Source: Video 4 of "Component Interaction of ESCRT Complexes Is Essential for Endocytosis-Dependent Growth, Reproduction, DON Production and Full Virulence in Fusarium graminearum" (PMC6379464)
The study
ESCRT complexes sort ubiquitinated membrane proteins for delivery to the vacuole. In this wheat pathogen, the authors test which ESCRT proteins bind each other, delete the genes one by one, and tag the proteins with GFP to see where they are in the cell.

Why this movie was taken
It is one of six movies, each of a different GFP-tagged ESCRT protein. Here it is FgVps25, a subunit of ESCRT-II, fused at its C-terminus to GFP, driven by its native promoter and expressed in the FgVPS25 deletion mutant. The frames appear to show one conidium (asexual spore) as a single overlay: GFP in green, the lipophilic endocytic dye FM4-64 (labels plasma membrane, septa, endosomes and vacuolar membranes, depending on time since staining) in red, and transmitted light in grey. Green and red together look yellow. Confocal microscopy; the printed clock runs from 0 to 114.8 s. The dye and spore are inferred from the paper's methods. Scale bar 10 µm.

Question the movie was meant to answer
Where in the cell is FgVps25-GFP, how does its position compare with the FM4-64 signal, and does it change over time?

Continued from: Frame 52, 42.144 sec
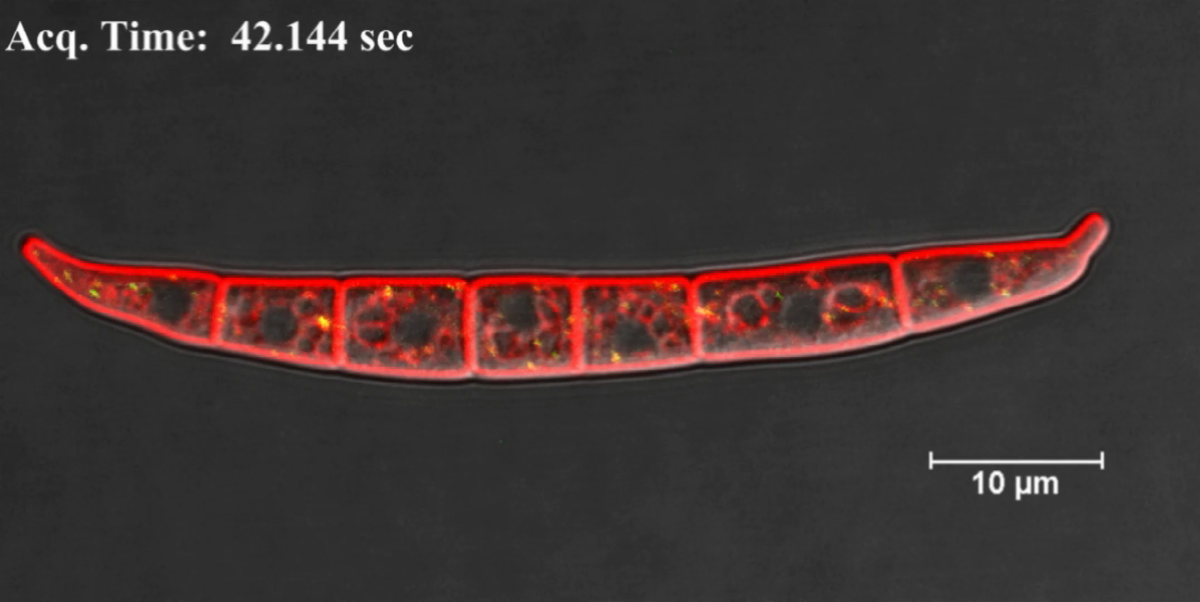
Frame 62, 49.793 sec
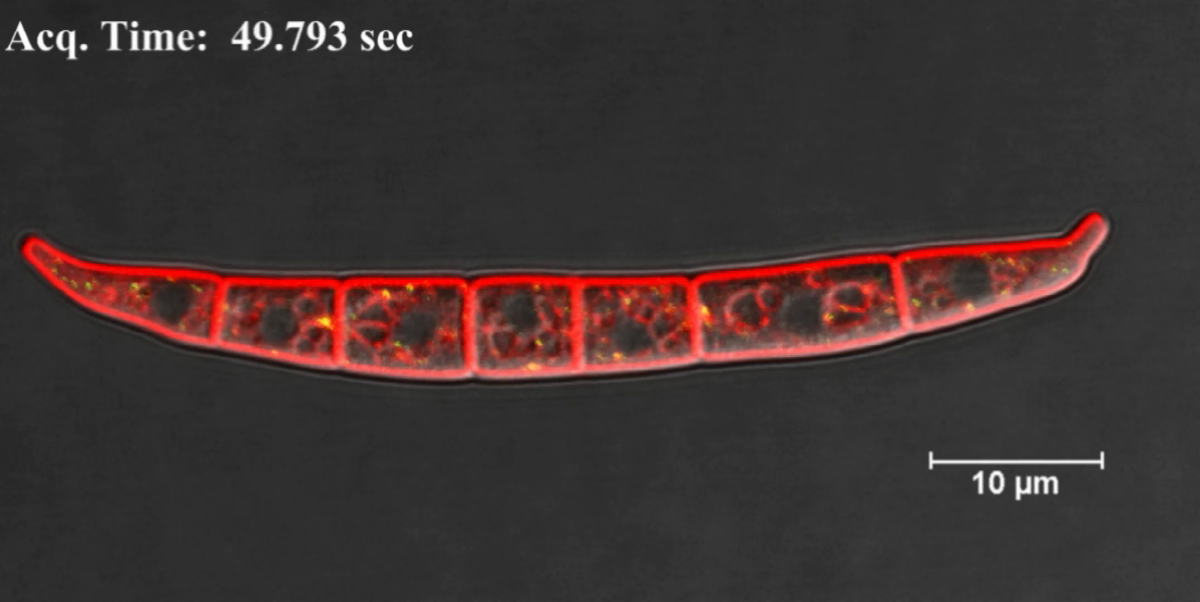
ESCRT-II-bearing membranes stay at a few sites while the mobile population redistributes, and the fourth compartment's lower cortical site becomes one of the stronger ones. Its FgVps25 body brightens at 45.968 s and is still there at 49.793 s, overlapping dye, more than 40 s after the site first filled. An endosome may be lodged there, or successive arrivals may be keeping it filled. The dye-poor punctum deeper in that compartment is lost by 45.968 s, and the one beside the sixth compartment's small vacuole goes by 49.793 s.

Inside the fifth septum, the elongated dye-positive group becomes clumped, then compact against the septum, consistent with small endosomes bunching or some leaving focus. In the third compartment, a dye-poor punctum appears between the vacuoles and the lower cortex, while FgVps25 fades from the corner by the third septum. In the seventh, small puncta appear toward the tip, but no track shows where they came from.

The cluster beside the second septum and the fifth compartment's lower-left punctum persist with dye, and the vacuole rims still lack an FgVps25 coat.

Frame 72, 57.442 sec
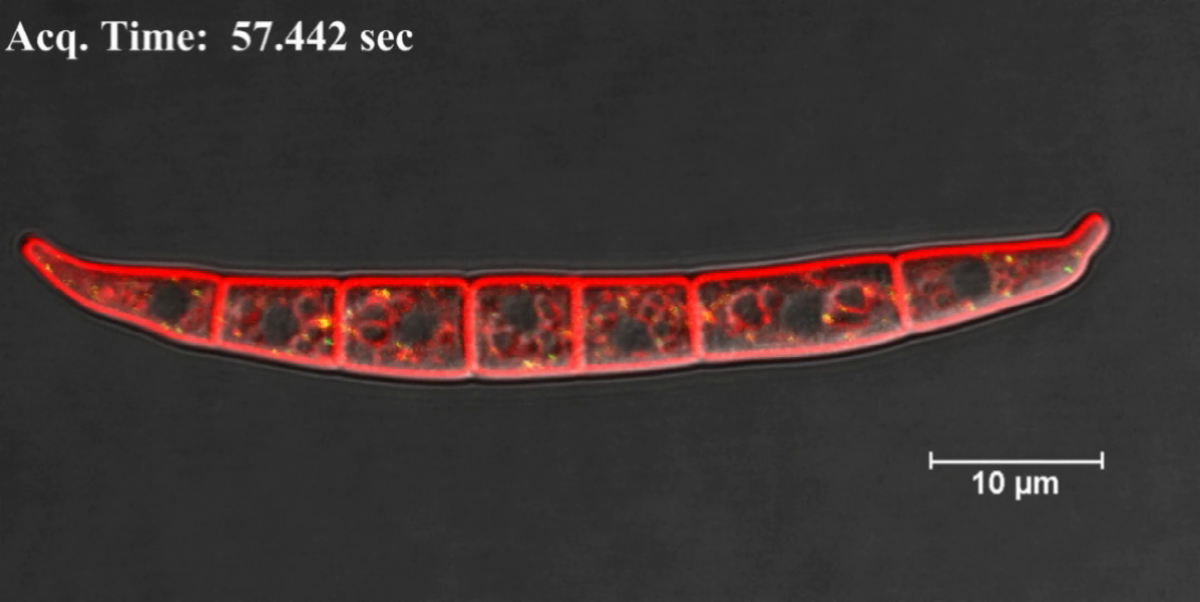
The ESCRT-II-bearing group inside the fifth septum disperses. Compact against the septum at 49.793 s, it has spread into several dye-overlapping spots by 53.618 s, and by 57.442 s an arc of weaker spots reaches from the wall toward the round vacuole. FgVps25 and FM4-64 spread together, supporting the view that this site is a loose cluster of small endosomes rather than one organelle, although members may also be leaving focus.

The fifth compartment's lower-left punctum, present since the start, drops sharply by 53.618 s and is absent by 57.442 s, so even a site held for some 50 s can empty within seconds. In the sixth, the punctum long seated at the nucleus-facing edge of the paired vacuoles brightens. Such an endosome could be docked before fusion, but no delivery is visible and the rims remain uncoated. Small puncta also appear below the round vacuole; their origin cannot be traced.

In the third compartment, the separate spots near the upper cortex give way to a tighter dye-positive cluster, and spots return beside the second septum, so gathering and dispersal occur at different sites over the same few seconds. The cluster beside the second septum and the fourth compartment's lower cortical site persist, the latter more elongated.

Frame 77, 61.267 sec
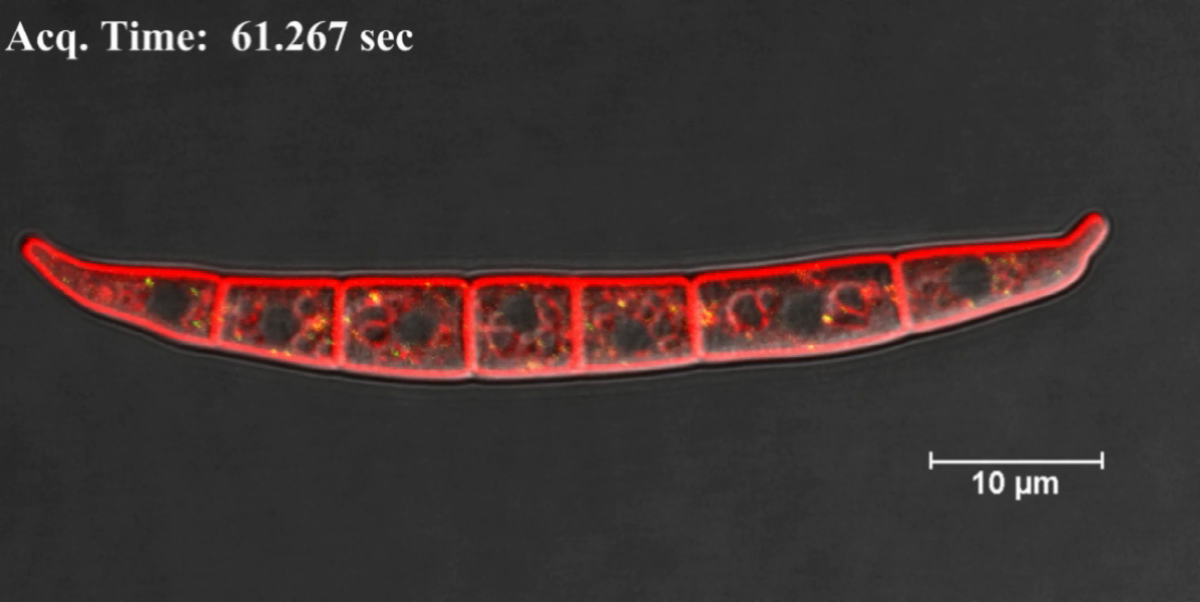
FgVps25's long-lived sites are changing internally as well as exchanging with the mobile pool. The bright cluster beside the second septum loosens into several weaker spots that still overlap FM4-64, its peak FgVps25 falling by nearly half, and the dye-poor punctum just below it dims. This again fits a loose group of small endosomes, although members leaving focus or partial ESCRT-II release could also weaken it. In the third compartment, the tighter group near the upper cortex persists with only a small shift.

In the first compartment, puncta are redistributed around the probable nucleus, with a strong, dye-poor one now on its tip-facing side. The fourth compartment's cortical band fades to about half, so its occupancy is weakening. Inside the fifth septum, dye-positive spots are again evident close to the wall, so the earlier dispersal was not permanent; regathering or return to focus could explain this. The punctum at the nucleus-facing edge of the paired vacuoles holds at its brightest so far, without visible fusion.

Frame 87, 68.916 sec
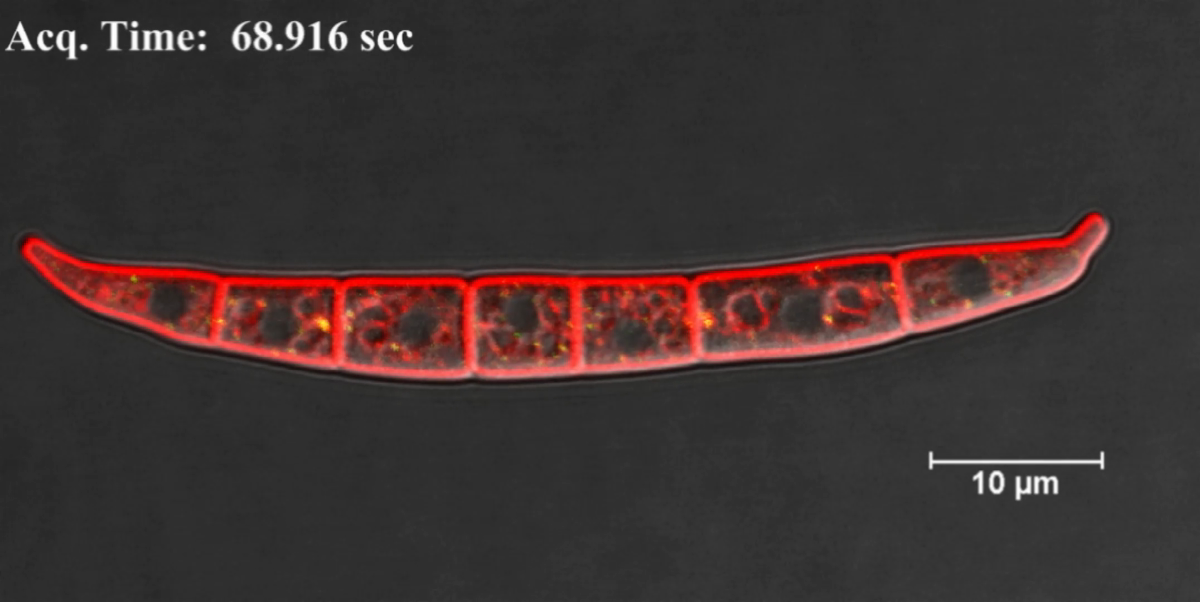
The ESCRT-II-bearing group beside the second septum gathers again: the weaker spots of 61.267 s give way to a compact, dye-positive cluster at 65.092 s that remains at 68.916 s. Its earlier loosening was therefore reversible, which favours small endosomes bunching and spreading, or shifting in and out of focus, over lasting loss of ESCRT-II. The dye-overlapping group inside the fifth septum also stays.

Elsewhere FgVps25 is more transient. In the third compartment, the cluster near the upper cortex thins to faint spots. In the fourth, the lower cortical site is nearly empty by 68.916 s after about a minute of occupancy. In the fifth, the bright dye-overlapping punctum above the probable nucleus is lost by 65.092 s, while FgVps25 near the fourth septum fluctuates and strengthens by 68.916 s. Dispersal of one endosome group could link these changes, but independent arrivals and losses fit equally well. A dye-poor punctum below the fourth compartment's probable nucleus holds its place from 65.092 to 68.916 s, so not every dye-poor spot is moving fast between channel scans. The large vacuoles show no fusion.

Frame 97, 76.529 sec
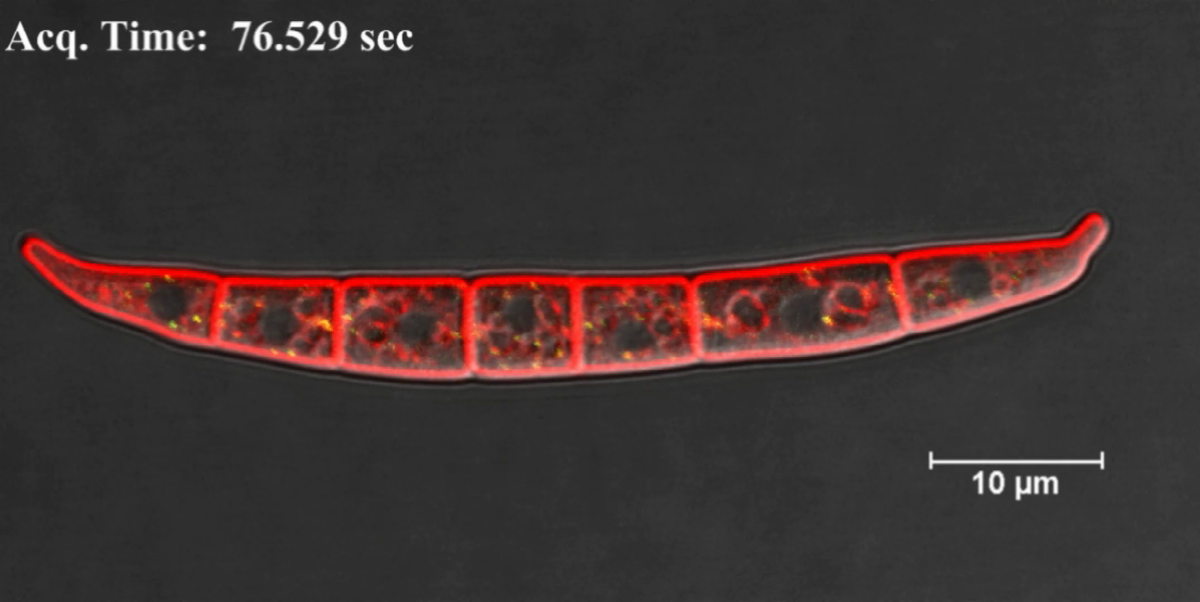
ESCRT-II-bearing endosome groups loosen again at two of their longest-lived sites, but out of step. The cluster beside the second septum, compact at 68.916 s, falls to less than half its peak FgVps25 at 72.704 s, just when the group inside the fifth septum is at its most extensive. By 76.529 s the first has largely recovered as an elongated body, while the second has broken into weaker spots. Opposite changes in the same image argue against one focus shift or bleaching step dimming the whole conidium and fit local dispersal and regathering, though single endosomes leaving focus remain possible.

Elsewhere FgVps25 increases. In the first compartment, a punctum appears below the probable nucleus by 72.704 s and is joined by another, with more dye, by 76.529 s. In the fifth, a punctum beside the fourth septum strengthens and holds, while a dye-positive body at the lower cortex becomes brighter. Arrival or fresh ESCRT-II assembly could explain each.

The punctum at the nucleus-facing edge of the paired vacuoles remains, now brighter, but shows no fusion and no spread around the rims.

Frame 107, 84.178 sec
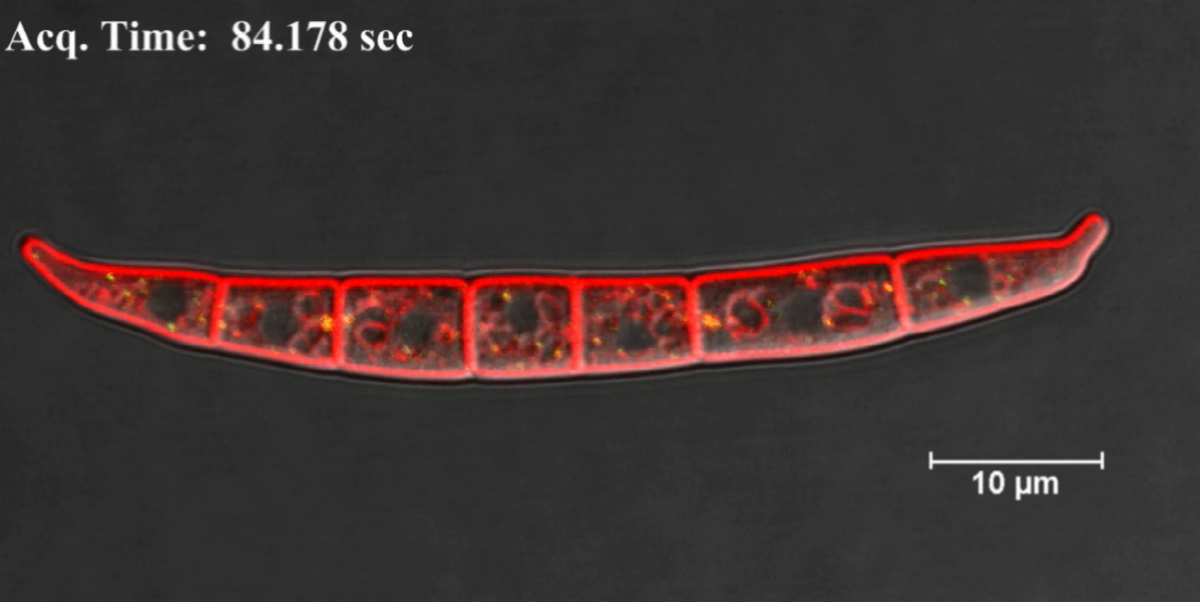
ESCRT-II-bearing endosomes are gathered again at both sites that had loosened. Beside the second septum, the cluster that had begun to recover stays bright and becomes rounder by 84.178 s; just inside the fifth, FgVps25 regains its extent by 80.353 s and holds. Both still lie over dye, which changes little. Endosomes probably return repeatedly to these sites, perhaps through a tether. A focus shift could contribute, but FgVps25 falls elsewhere: the punctum at the nucleus-facing edge of the paired vacuoles weakens to half while those vacuoles stay separate. A dye-positive punctum becomes prominent near the sixth septum, with no track linking the two.

In the fourth compartment, puncta stay near the lower corner by the fourth septum, some with little dye, and a faint band lies on the lower cortex at 80.353 s. By 84.178 s the band is weaker and a bright dye-positive punctum has appeared between the probable nucleus and the upper cortex. In the first, the puncta below the nucleus dim but remain as one appears on its tip-facing side; movement or independent turnover would fit.

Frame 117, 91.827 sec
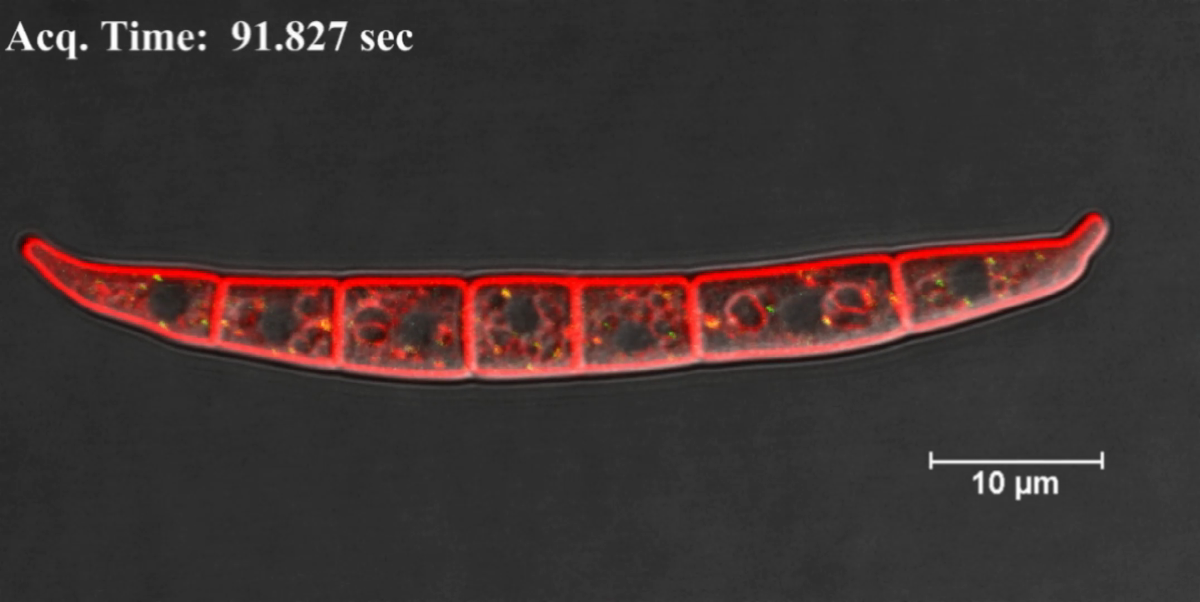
The two long-lived endosome groups loosen again, one after the other. Inside the fifth septum FgVps25 has already shrunk at 88.003 s and continues to 91.827 s, while the cluster beside the second septum is still broad and bright at 88.003 s and only then becomes smaller and weaker. Both stay over dye. The staggered falls fit local bunching and spreading better than one focus shift, and FgVps25 rises elsewhere: a dye-poor punctum becomes prominent between the sixth compartment's round vacuole and probable nucleus, and another appears beside the fifth compartment's nucleus. Mobile endosomes arriving, or ESCRT-II assembling on membrane with little dye, would fit; no track links them to the loosening groups.

The punctum at the nucleus-facing edge of the paired vacuoles recovers by 91.827 s, so its earlier weakening did not mark completed fusion. The rim of the round vacuole's small neighbour, faint from 76.529 to 88.003 s, is outlined again, so that vacuole probably left focus rather than fused. In the fourth compartment, the punctum above the nucleus persists and brightens.

In the first compartment, the tip-side punctum seen at 88.003 s is lost as others appear near the nucleus and first septum, consistent with movement or independent turnover.

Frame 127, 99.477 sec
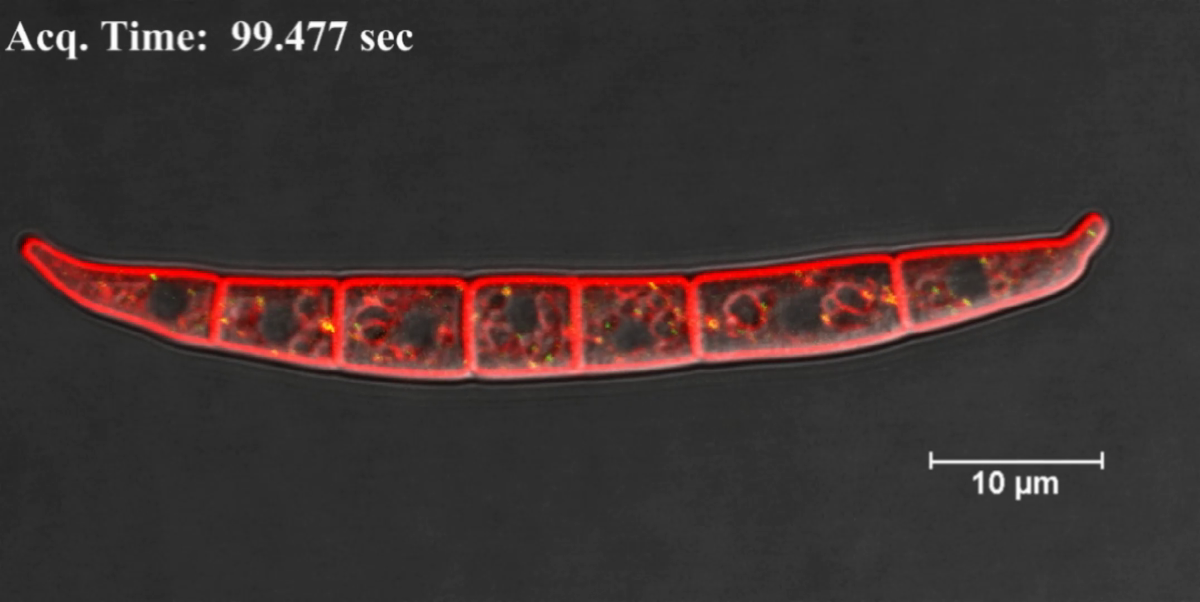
ESCRT-II-bearing endosomes gather in the sixth compartment between the paired vacuoles and the sixth septum. The modest dye-positive body at the wall at 95.652 s becomes a brighter, branched cluster by 99.477 s. FgVps25 and FM4-64 rise together, so membrane probably moved in or came into focus, rather than ESCRT-II simply loading onto endosomes already there. The punctum at the nucleus-facing edge of the paired vacuoles holds, and a small dye-bounded lumen becomes clear beside it, at the end of the membrane the two vacuoles share. It could be a small vacuole coming into focus or membrane remodelling there; no fusion is visible.

The dye-poor punctum beside the round vacuole shifts by about 0.7 µm onto the rim between that vacuole and its small neighbour by 95.652 s and stays there. Lying over the dyed rim, it now looks less dye-poor. Contact with the vacuole or overlap in projection would both fit.

The cluster beside the second septum regains brightness by 95.652 s and holds, while the one inside the fifth septum stays small. Their recoveries are thus not synchronous, which weakens a shared focus shift as the explanation. FgVps25 also stays above the first compartment's nucleus, and a punctum appears in the seventh compartment's narrow tip.

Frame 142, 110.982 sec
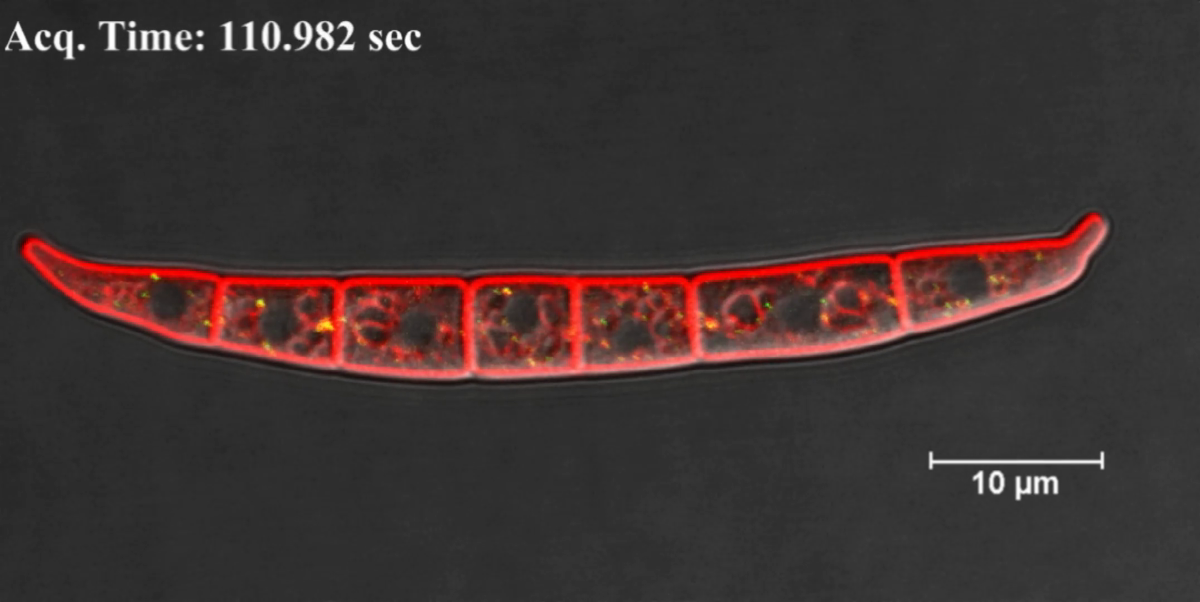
ESCRT-II persists on something nearly free of dye beside the sixth compartment's round vacuole. The punctum lay on the rim between that vacuole and its small neighbour through 103.301 s, then sits just off it, again with little dye, at 107.126 and 110.982 s. Its FgVps25 never lapses, so the rim contact did not end in fusion or lasting release. Rapid motion between channel scans is a poor explanation for a spot that keeps nearly the same place, so an endosome holding little FM4-64, or an ESCRT-II assembly off dye-labelled membrane, is more likely.

At the other end of that compartment, the dye-positive cluster is brightest at 103.301 s, then weakens by about a quarter and divides while staying at the wall. A dye-poor punctum is evident at the paired vacuoles' nucleus-facing edge by 110.982 s, but the vacuoles stay separate.

The cluster beside the second septum brightens and broadens with dye. At 103.301 s a dye-positive group also appears across the wall, in the third compartment, and largely disperses by 107.126 s. FgVps25 becomes prominent near the second compartment's probable nucleus. The seventh compartment's tip punctum is lost by 107.126 s, so that visit was brief.

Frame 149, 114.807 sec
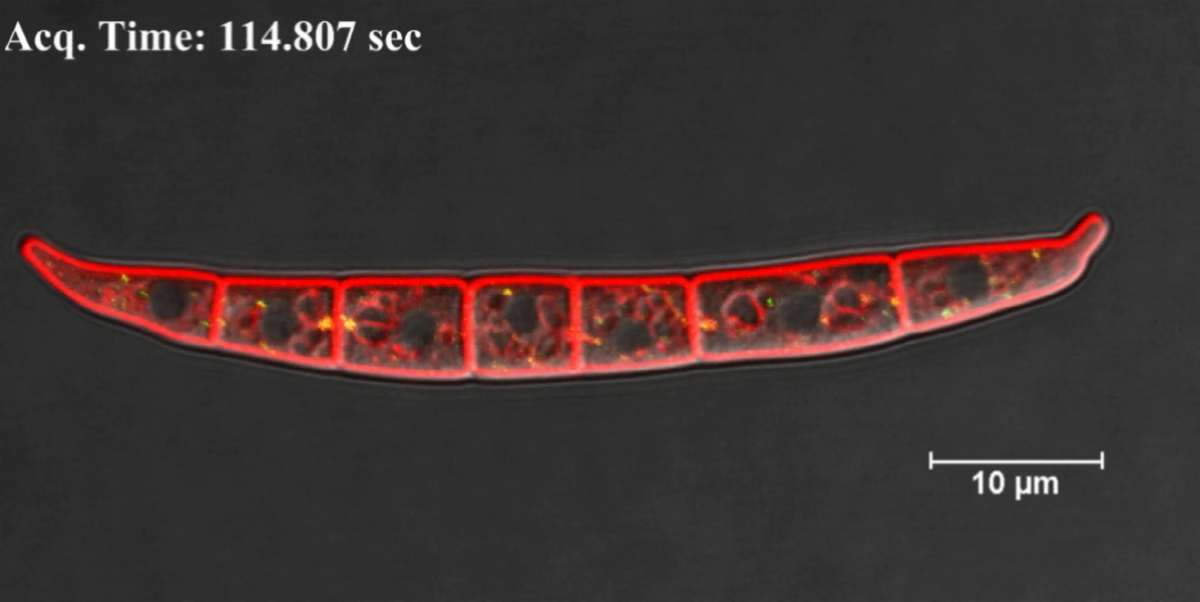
An ESCRT-II-bearing endosome group gathers in the third compartment, between the second septum and the vacuoles, where one had appeared briefly at 103.301 s. Only weak signal was there at 110.982 s, but by 114.807 s FgVps25 and FM4-64 are strong together, so labelled membrane probably moved in, or came into focus, rather than ESCRT-II simply loading in place. It faces the long-lived cluster across the wall. Septa of related fungi have pores (PMC5745230), so passage is conceivable, but the original cluster remains and no crossing is visible.

In the first compartment, the punctum above the probable nucleus is lost after about 20 s there, as others appear toward the tip. In the seventh, a dye-positive punctum near the upper cortex and a dye-poorer one near the lower cortex brighten. The dye-poor punctum by the sixth compartment's round vacuole holds.

Over nearly 115 s, FgVps25 stays punctate and often, not always, overlaps dye, without coating vacuole rims or plasma membrane. That fits ESCRT-II on endosomes, some lingering and others mobile; cargo sorting itself is not visible.

